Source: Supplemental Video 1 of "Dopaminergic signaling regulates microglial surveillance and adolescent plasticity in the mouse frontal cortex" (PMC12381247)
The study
The authors image microglia, the brain's resident immune cells, and dopamine axons by two-photon microscopy through a chronic cranial window in awake, head-fixed mice. They test whether microglia react to activity of the dopamine axons that run from the midbrain (VTA) to frontal cortical area M2.

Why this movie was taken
It is the no-stimulation condition, to be compared with imaging during optogenetic (blue light) stimulation of the dopamine axons in the same animals. The mouse is adolescent, a Cx3cr1-GFP x Th-Cre cross, with ChR2-tdTomato virus injected in the VTA. Microglia carry GFP; the movie is a single greyscale panel, presumably the GFP channel (the axon channel does not appear to be shown). Each frame is a maximum projection of 10 µm of depth, one per minute from 0 to 10 min (clock at top left). No stimulation is given. Scale bar 20 µm.

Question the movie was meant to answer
Without stimulation, what do the microglial cell bodies and processes do over 10 min, and how much of the surrounding tissue do the processes cover?

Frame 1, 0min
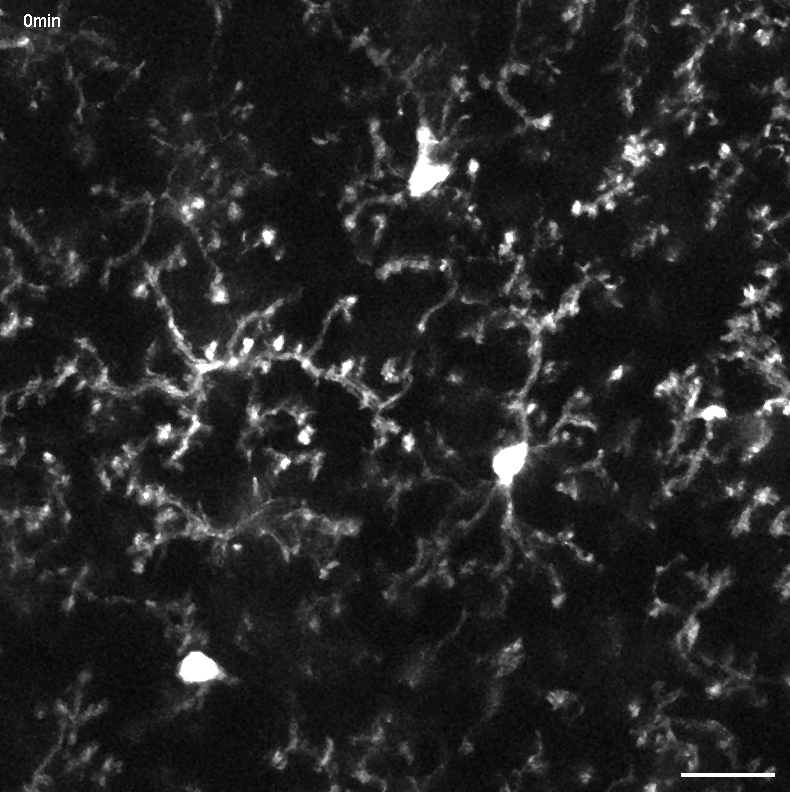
These microglia are in the ramified, surveying form expected of healthy cortex. The GFP made by Cx3cr1-expressing cells fills three compact somata, each under about 10 µm across and well over 50 µm apart, consistent with microglia tiling the tissue into separate territories. The central cell sends out a few primary processes that divide into finer branches with knobbly or bulbous tips. Other arbors, such as the long branched one to its left, have no clear soma here, so their cell bodies probably lie outside the 10 µm slab.

In other work, the somata of such cells stay put while actin-driven processes extend and retract over minutes, contacting synapses, axons and vessels. Purinergic signals draw processes in, and in awake mice noradrenaline restrains this surveillance. The study asks whether dopamine axons from the VTA also steer the processes; this unstimulated run measures how much they move and how much tissue they cover without that drive.

At this instant the processes occupy only a minority of the plane. The dark gaps presumably hold neurons, neuropil and vessels, unlabelled here, and some may be reached by branches above or below. I see no swollen, amoeboid or clustered cells to suggest injury, but one frame cannot show motility.

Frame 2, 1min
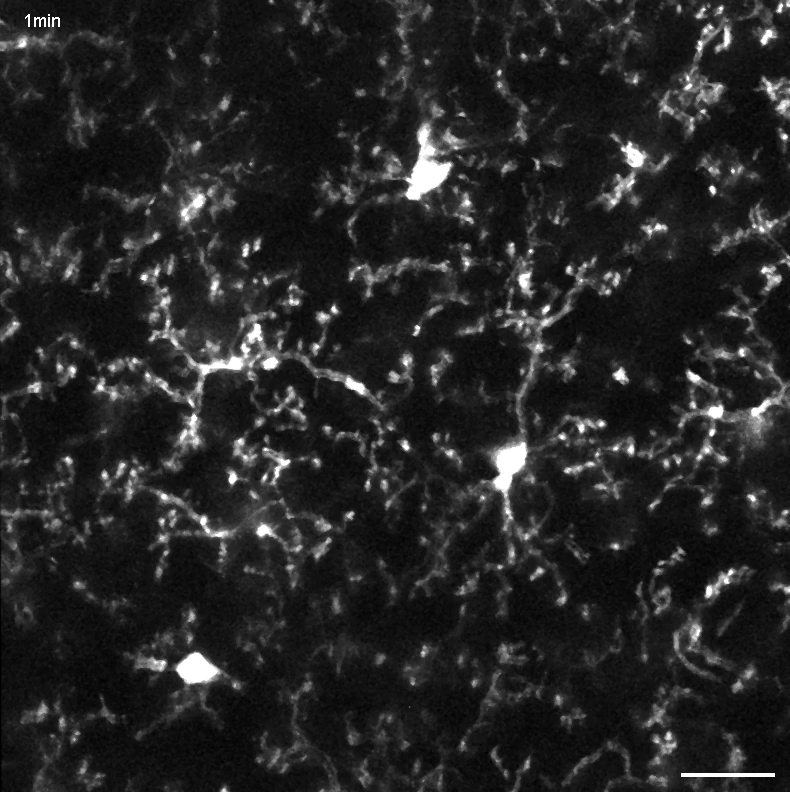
The three somata hold position and their thick primary processes keep their layout, so the cells stay anchored, but the fine branches differ almost everywhere from a minute ago, which is more than ordinary surveillance readily explains. On the branched arbor left of the central cell, the row of knobs along the main limb has given way to a different cluster, and more thin branches show in the gap below. One slender side branch ends in two separate knobs instead of a bent tip.

Microglia do sample neuropil by turning over twigs on a stable scaffold, and Arp2/3-driven actin branching supports this in other work (PMC12993954). But process ends in awake mouse cortex move only about 1.4 µm per minute (PMC10746140), whereas here bright twigs and faint background arbors change together across the whole field. A shift to another depth, or a break between these two images, therefore probably adds to real motility, and no single twig can be called extended or retracted. The area filled by processes is nearly unchanged, about 15% of the field, and gains show no shared direction, so nothing suggests attraction to a local signal.

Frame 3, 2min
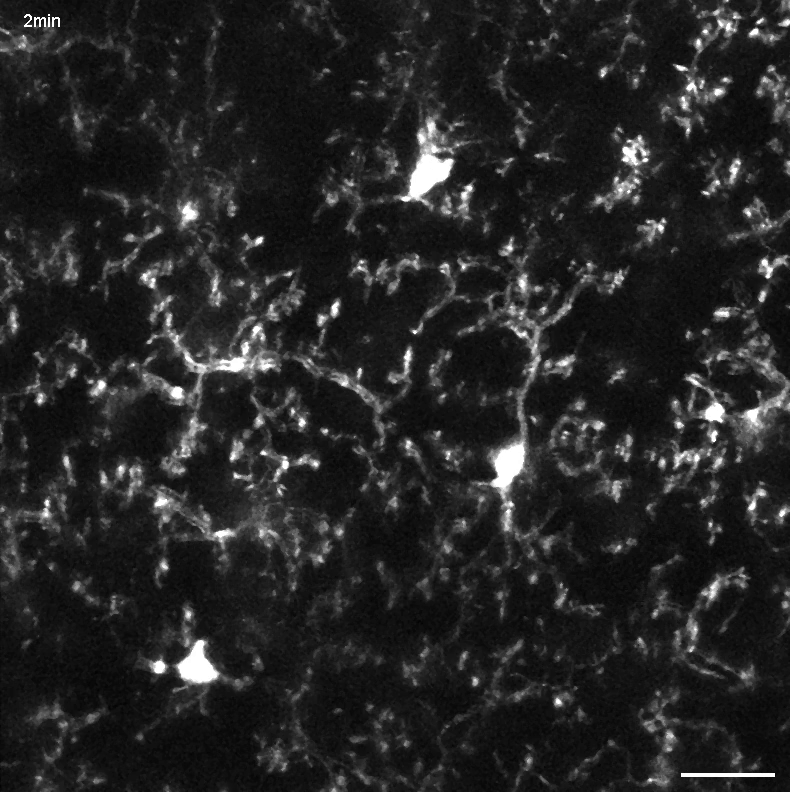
The microglia keep scanning from fixed somata, and this minute's change is much smaller than the last: all three cell bodies and the main forks of the left arbor and central cell persist while twigs on them are replaced. Newly filled and newly vacated area are equal, each about 5% of the field against some 15% occupied. Such matched gain and loss is what local actin turnover in many twigs would give, moving contacts over neuropil without enlarging a territory.

On the left arbor, an oblique side branch above the main limb now joins a ruffled tuft that was already visible beyond it, so the link may have grown or entered the slab. The bright swelling along the right-hand limb has gone. Beside the lower-left soma a knobbly process is now a rounded bulb, and that soma carries a blunt protrusion about 3 µm long.

Several limbs look doubled, probably because the awake brain shifted between the projected depths, so thickening and the ring of processes beside the central soma cannot be read as remodelling or wrapping of a target. The curved branch between the left arbor and the central cell is now continuous and forks, one arm reaching the central crown. Its lower tip stops about 2 µm from a twig of the left arbor. No common direction of extension has emerged.

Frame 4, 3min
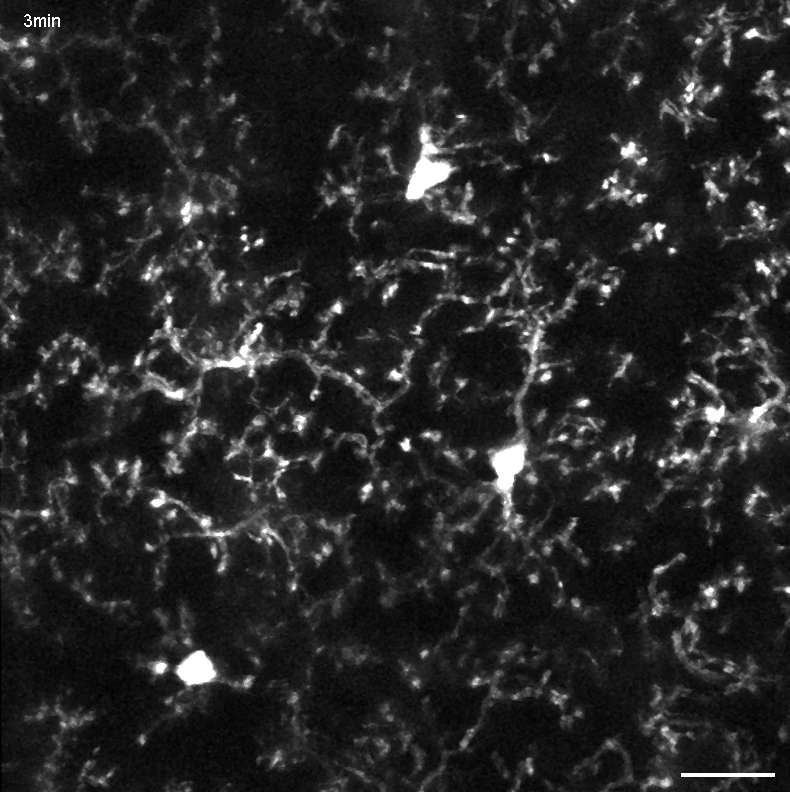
The microglia keep remodelling their fine twigs on a stable frame, and the territory they sample does not clearly expand: newly filled and vacated areas are again almost equal, near 5% of the field each. The three somata and the central cell's trunk and main fork hold their places, while its crown becomes a different mesh of thin branches. Partway along the trunk, a stubby side process is replaced by a thin filament beside a separate bulb. Below the left arbor's right-hand limb, a faint side filament about 5 µm long now ends in a bulb. Both fit local actin rebuilding of single tips. The lower-left soma has lost its blunt protrusion.

The twig of the left arbor and the tip of the curved branch now meet, and the branch's fork is joined to the central crown. Neighbouring processes may be touching there, but overlap in the projection could look the same.

The ring beside the central soma has broken into short segments, which argues against lasting wrapping of a target. Limbs are less doubled than a minute ago, so some newly resolved twigs may not be new growth. The wide gap between the crown and the cell to its right stays largely empty.

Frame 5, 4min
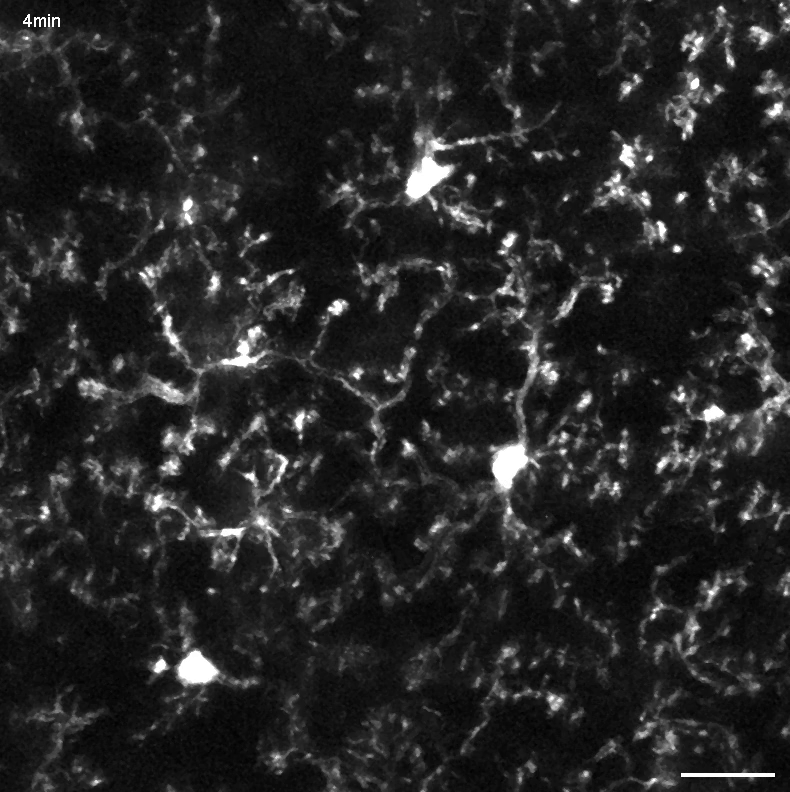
The microglia still survey from fixed somata, but depth movement accounts for the largest change this minute. The uppermost cell's nearly straight process is now bright and continuous for about 20 µm. Its near half was already traceable and process ends advance only about 1.4 µm per minute in awake cortex (PMC10746140), so this existing branch most likely moved into the slab. Likewise, the central cell's right crown limb has lost its link to the trunk but keeps its hooked, bulbous end, which suggests that its base left the slab rather than that the limb retracted.

Smaller changes fit real twig turnover: beside the central trunk, the thin filament has gone and the bulb has become a broader ruffled tuft, and on the left arbor a side branch now ends in one compact round bulb. Both are probably actin rebuilding a tip locally. The gap toward the right-hand cell remains unfilled, with no directed outgrowth.

The curved branch keeps its fork toward the central crown, while a dark break of 1 to 2 µm again separates its tip from the left arbor's twig. A brief meeting of two neighbours' processes therefore remains possible.

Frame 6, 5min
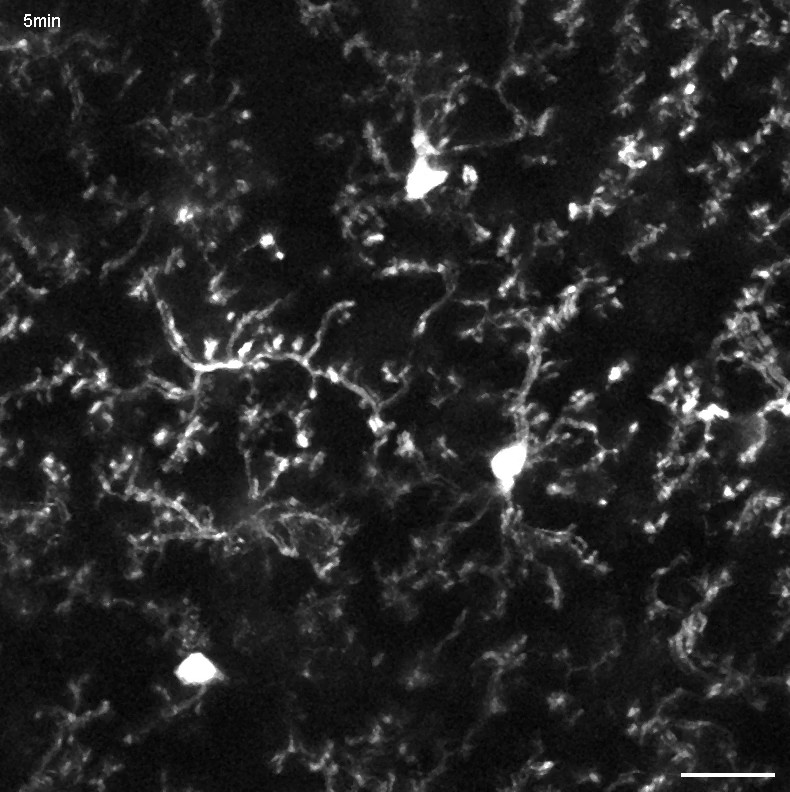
The somata and thick processes stay where they were, but almost every fine branch differs from a minute ago, and this cannot be read as a minute of surveillance. The arbors resemble those at 0 min far more closely than those at 4 min: on the left arbor the separate knobs stand along the main limb again, the side branch that ended in a round bulb has a long bent tip, and the central cell's right crown limb is joined to the trunk as it was at the start. Independent actin turnover in hundreds of twigs would not restore an earlier pattern in every cell at once. A jump in depth, or an image out of time order, is more likely, so the change from bulb to bent tip cannot be called a remodelling event.

Within the image, the knobs on the left arbor may be filopodia sampling nearby neuropil, and a stalked bulb hangs below its limb. The evenly spaced, parallel fringes on the central cell's right crown limb probably include copies of one edge made by brain motion between depths. Processes still fill about 15% of the field, and apart from an isolated bright spot the gap toward the right-hand cell stays open.

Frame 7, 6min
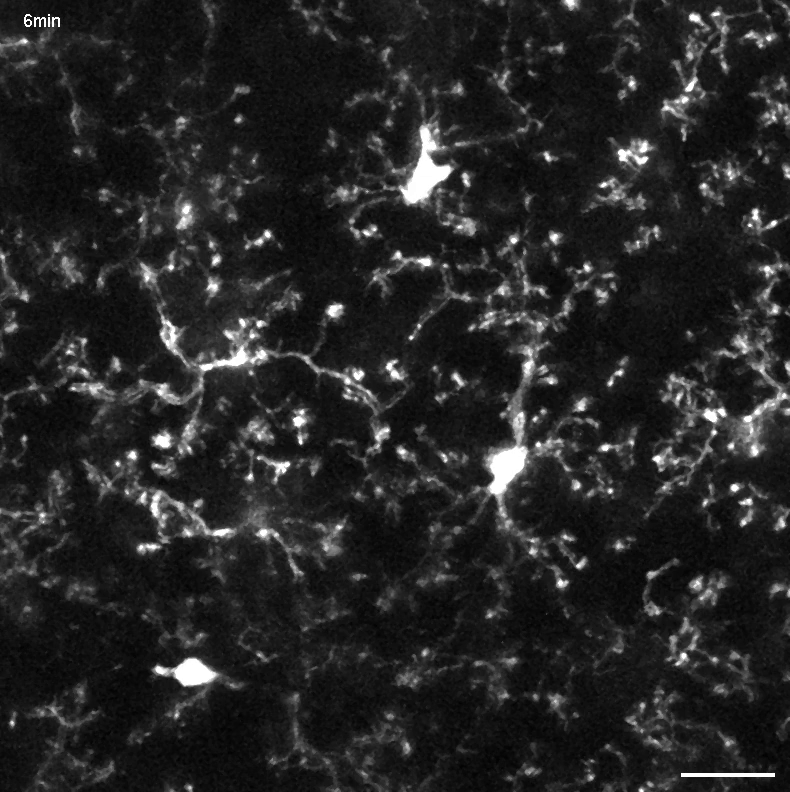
The arbors are back in a pattern that continues from 4 min rather than from 5 min, so the microglia were probably scanning steadily and the 5 min image was the exception. On the left arbor, the side branch ends in a round bulb on a slender stalk just as at 4 min. It need not have thinned and swollen again, and no reversal of a tip is shown. The central cell's right crown limb has likewise lost its broad parallel fringes, and the short bulb-tipped process beside the lower-left soma is present as before.

Compared with 4 min, the knobs along the left arbor's main limb form a denser tuft, and twigs extend above the central crown. These are plausible turnover, although the lower-left soma's narrower outline shows that depth has also moved.

The curved branch still forks and its arm joins the central crown, while about 4 µm now separates its tip from the left arbor's twig. The near-contact of 2 to 4 min has thus opened, by withdrawal or by tilt. The right-hand gap remains sparse, with no shared direction of outgrowth.

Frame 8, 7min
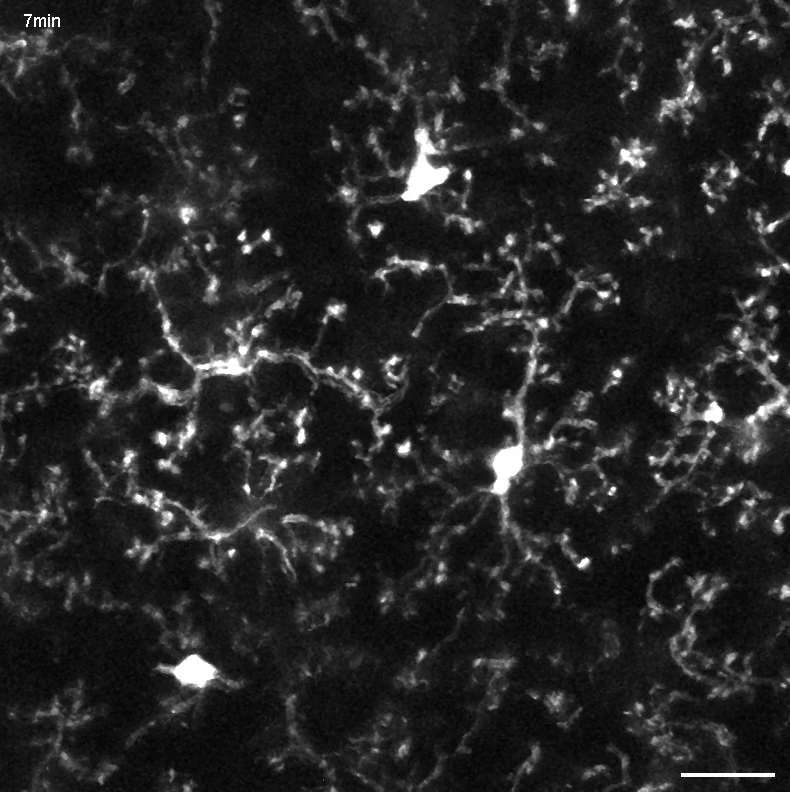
The microglia keep exchanging twigs on fixed somata, and the left arbor shows it best: the dense tuft on its main limb has opened into separate twigs, some bulb-tipped, while the neighbouring side branch keeps its round bulb on a slender stalk. Tips on one limb thus seem to remodel independently, as expected of local actin control rather than a cell-wide response. Below that limb, a compact clump has given way to a thin beaded filament, probably a tip extending, though tilt or depth could contribute.

Depth movement explains the longest changes. The uppermost cell's straight process has dimmed along its length while branches beyond its far end remain. Below the central cell, a long branch that was traceable at 4 min and broken into fragments at 6 min is whole again, too much for one minute's growth. The lower-left soma is broader and its side process has lost its bulb, which fits the same cause.

The curved branch is continuous with its fork, but its tip stays more than 3 µm from the left arbor. The right-hand gap stays sparse, without directed outgrowth.

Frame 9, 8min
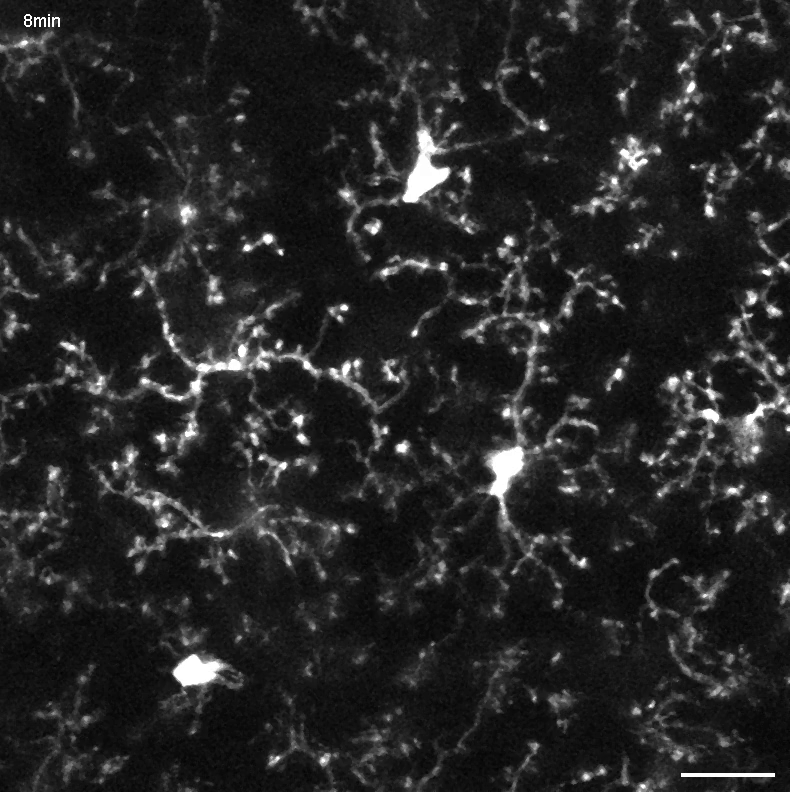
The microglia keep sampling from fixed somata, and this is the least changed minute so far: about 4% of the field is newly filled and 4% vacated. Twigs are rebuilt at separate sites rather than across a whole cell. On the left arbor, the side branch's round bulb, unchanged at 6 and 7 min, has opened into a small fork of knobs while its slender stalk persists. A compact tip has become a probing one, probably driven by local actin. Farther along the main limb, the row of bulb-tipped twigs has become an upright pair.

Below that limb, a thin filament over 10 µm long now joins it to the knobs beneath. Those knobs were already present, so the filament is more likely a link coming into view than new growth. The uppermost cell's straight process is brighter and continuous, which supports depth movement rather than retraction at 7 min. The left arbor's limbs are less doubled, so brain motion was probably smaller this minute.

The curved branch's fork is clearly joined to the central crown, making that cell its likeliest owner, although the uppermost cell's descending process also comes close. The right-hand gap remains sparse, without directed outgrowth.

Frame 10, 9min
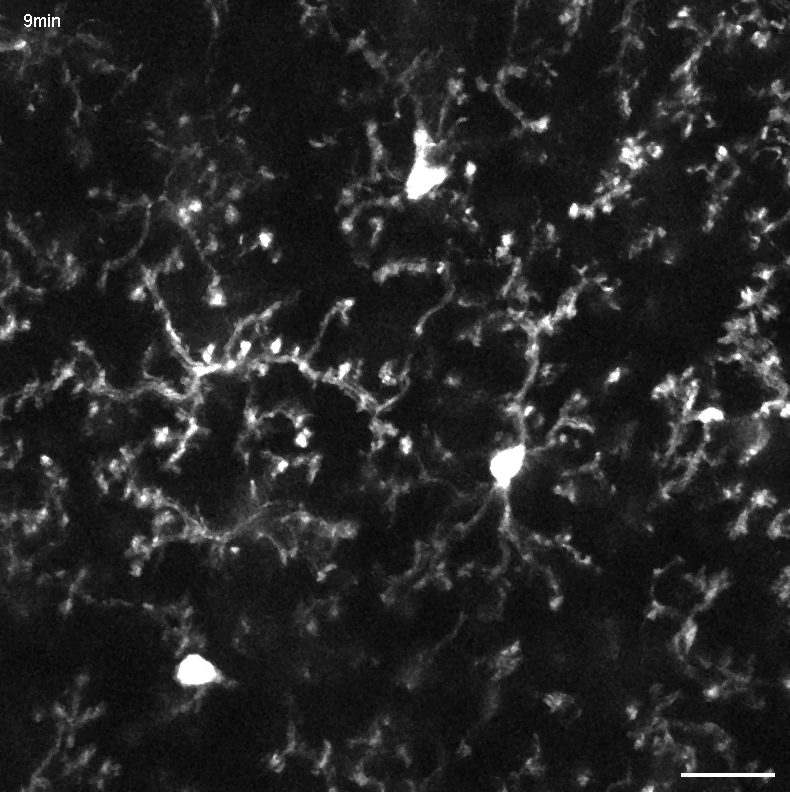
The microglia continue local scanning from fixed somata, but this picture is the 0 min picture again, displaced by less than 1 µm: every twig, and even the random background grain, coincides. Living cells cannot do that, so one of the two time points carries the wrong image. It follows 8 min about as closely as other neighbours follow each other, whereas it matched 1 min poorly, so it probably belongs here and the true 0 min state was probably not shown. It therefore says nothing about cells returning to where they started.

Read as the sequel to 8 min, twig remodelling is clearest on the left arbor: the side branch's small fork has become a longer arm with a blunt end and a short second prong, which continues the opening of its bulb, probably by local actin growth. Separate bulbs now stud the main limb.

Depth movement accounts for the longest losses. The uppermost cell's straight process has faded although its far end persists, the long branch below the central cell is broken up, and the lower-left soma has lost its looped side process. In the central crown the left limb is fragmented while the right limb is broader, which tilt or depth explains at least as well as a shift in coverage. The curved branch's link to the crown has faded. The right-hand gap stays sparse.

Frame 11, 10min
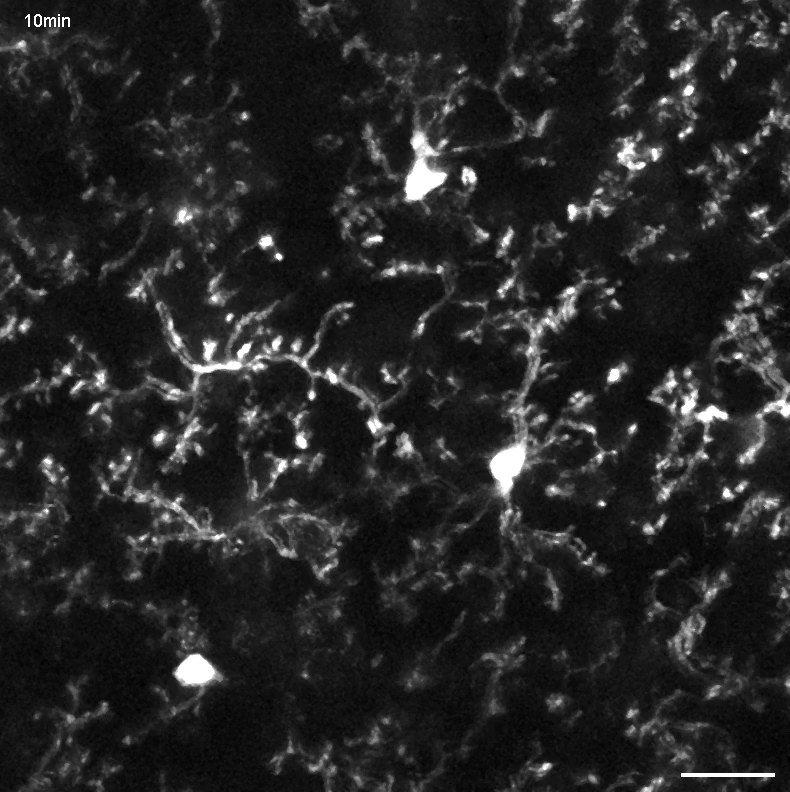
The microglia scan with short-lived twigs from fixed somata to the end, but this picture is the 5 min picture again, matching down to the background grain. It fits closely after 9 min and matched neither 4 nor 6 min, so it probably belongs here and the 5 min image was the misplaced copy. The recurrence is not tips returning to preferred contacts.

Read as the sequel to 9 min, the left arbor's side branch has a slender bent arm, its second prong now detached, completing a one-way change from round bulb through fork to thin probe. The knobs on the main limb persist, and a bulb on a stalk now hangs below it, so tips still change independently, probably through local actin turnover. The central cell's side process now meets a forked twig beyond it through a thin bridge. Part of that twig was already visible, so a link entering the slab is as likely as growth.

The uppermost cell's straight process is continuous again, against its having retracted at 9 min. Fringes on the central trunk and right crown limb show that brain motion still mimics some twigs.

Processes fill about 15% of the projection, as throughout. Gains and losses balance, with no soma migration or directed outgrowth. The usable baseline probably runs from 1 to 10 min without 5 min, and comparison with dopamine-axon stimulation needs those time points corrected.

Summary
Microglia survey cortex from stationary somata: a few primary processes hold up fine twigs that actin extends and retracts, and Arp2/3 activity supports this surveillance in other work (PMC12993954). Here Cx3cr1-driven GFP shows three somata and their main limbs holding position while twigs are exchanged. The movie holds only nine different images. The 9 min picture is the 0 min picture, and the 10 min picture is the 5 min picture, each displaced by under 1 µm but matching down to the background grain. Both fit well after 8 min and poorly at 0 and 5 min, so the early copies are probably the misplaced ones.

Taken in the order 1-4, then 6-10 min, the arbors change gradually and keep diverging from their starting pattern. The wholesale changes at 0-1, 4-5 and 5-6 min are then artefacts of order, not bursts of motility or reversals. Some depth motion remains, as when the uppermost cell's straight process brightens at 4 min and fades at 9 min. No injury-like form appears.

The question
Somata stay fixed, which all frames show clearly. In each usable minute about 4-6% of the field is newly filled by processes and a similar area is vacated, so coverage per projection stays near 15%; a looser brightness cut-off gives 25-27%, equally steady. Added over the nine distinct images, the area touched rises from 15% to 37%, with smaller additions later. That is an upper estimate of surveillance, because depth shifts and brain motion count as newly surveyed tissue. Tip speeds cannot be measured reliably at one image per minute; in awake cortex elsewhere process ends move about 1.4 µm per minute (PMC10746140). The true 0 and 5 min states are probably missing. The effect of dopamine axons cannot be judged here.

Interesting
1. The left arbor's side branch changes in one direction once the repeats are removed: paired knobs at 1-2 min, a round bulb at 4, 6 and 7, a fork at 8, an arm with a prong at 9 and a slender bent tip at 10. A compact tip may be opening into a probe. Confidence is moderate, since tilt could mimic part of it. Image full-depth stacks every few seconds with an actin reporter, then perturb Arp2/3 or cAMP.

2. A twig of the left arbor and the tip of a curved branch, which forks to the central crown, come within 2 µm at 2 min, meet at 3, and lie about 4 µm apart by 6. Two neighbours may touch and part at a territorial border, or projection may only bring them together. Confidence is low. Label single microglia in different colours and image in three dimensions.

3. The gap between the central crown and the right-hand cell, about 25-40 µm wide, stays sparse throughout. It could be a territorial border, or hold a neuronal soma or vessel. The sparseness is fairly certain within this slab; its cause is a guess. Label vessels and neurons, and image deeper and longer.

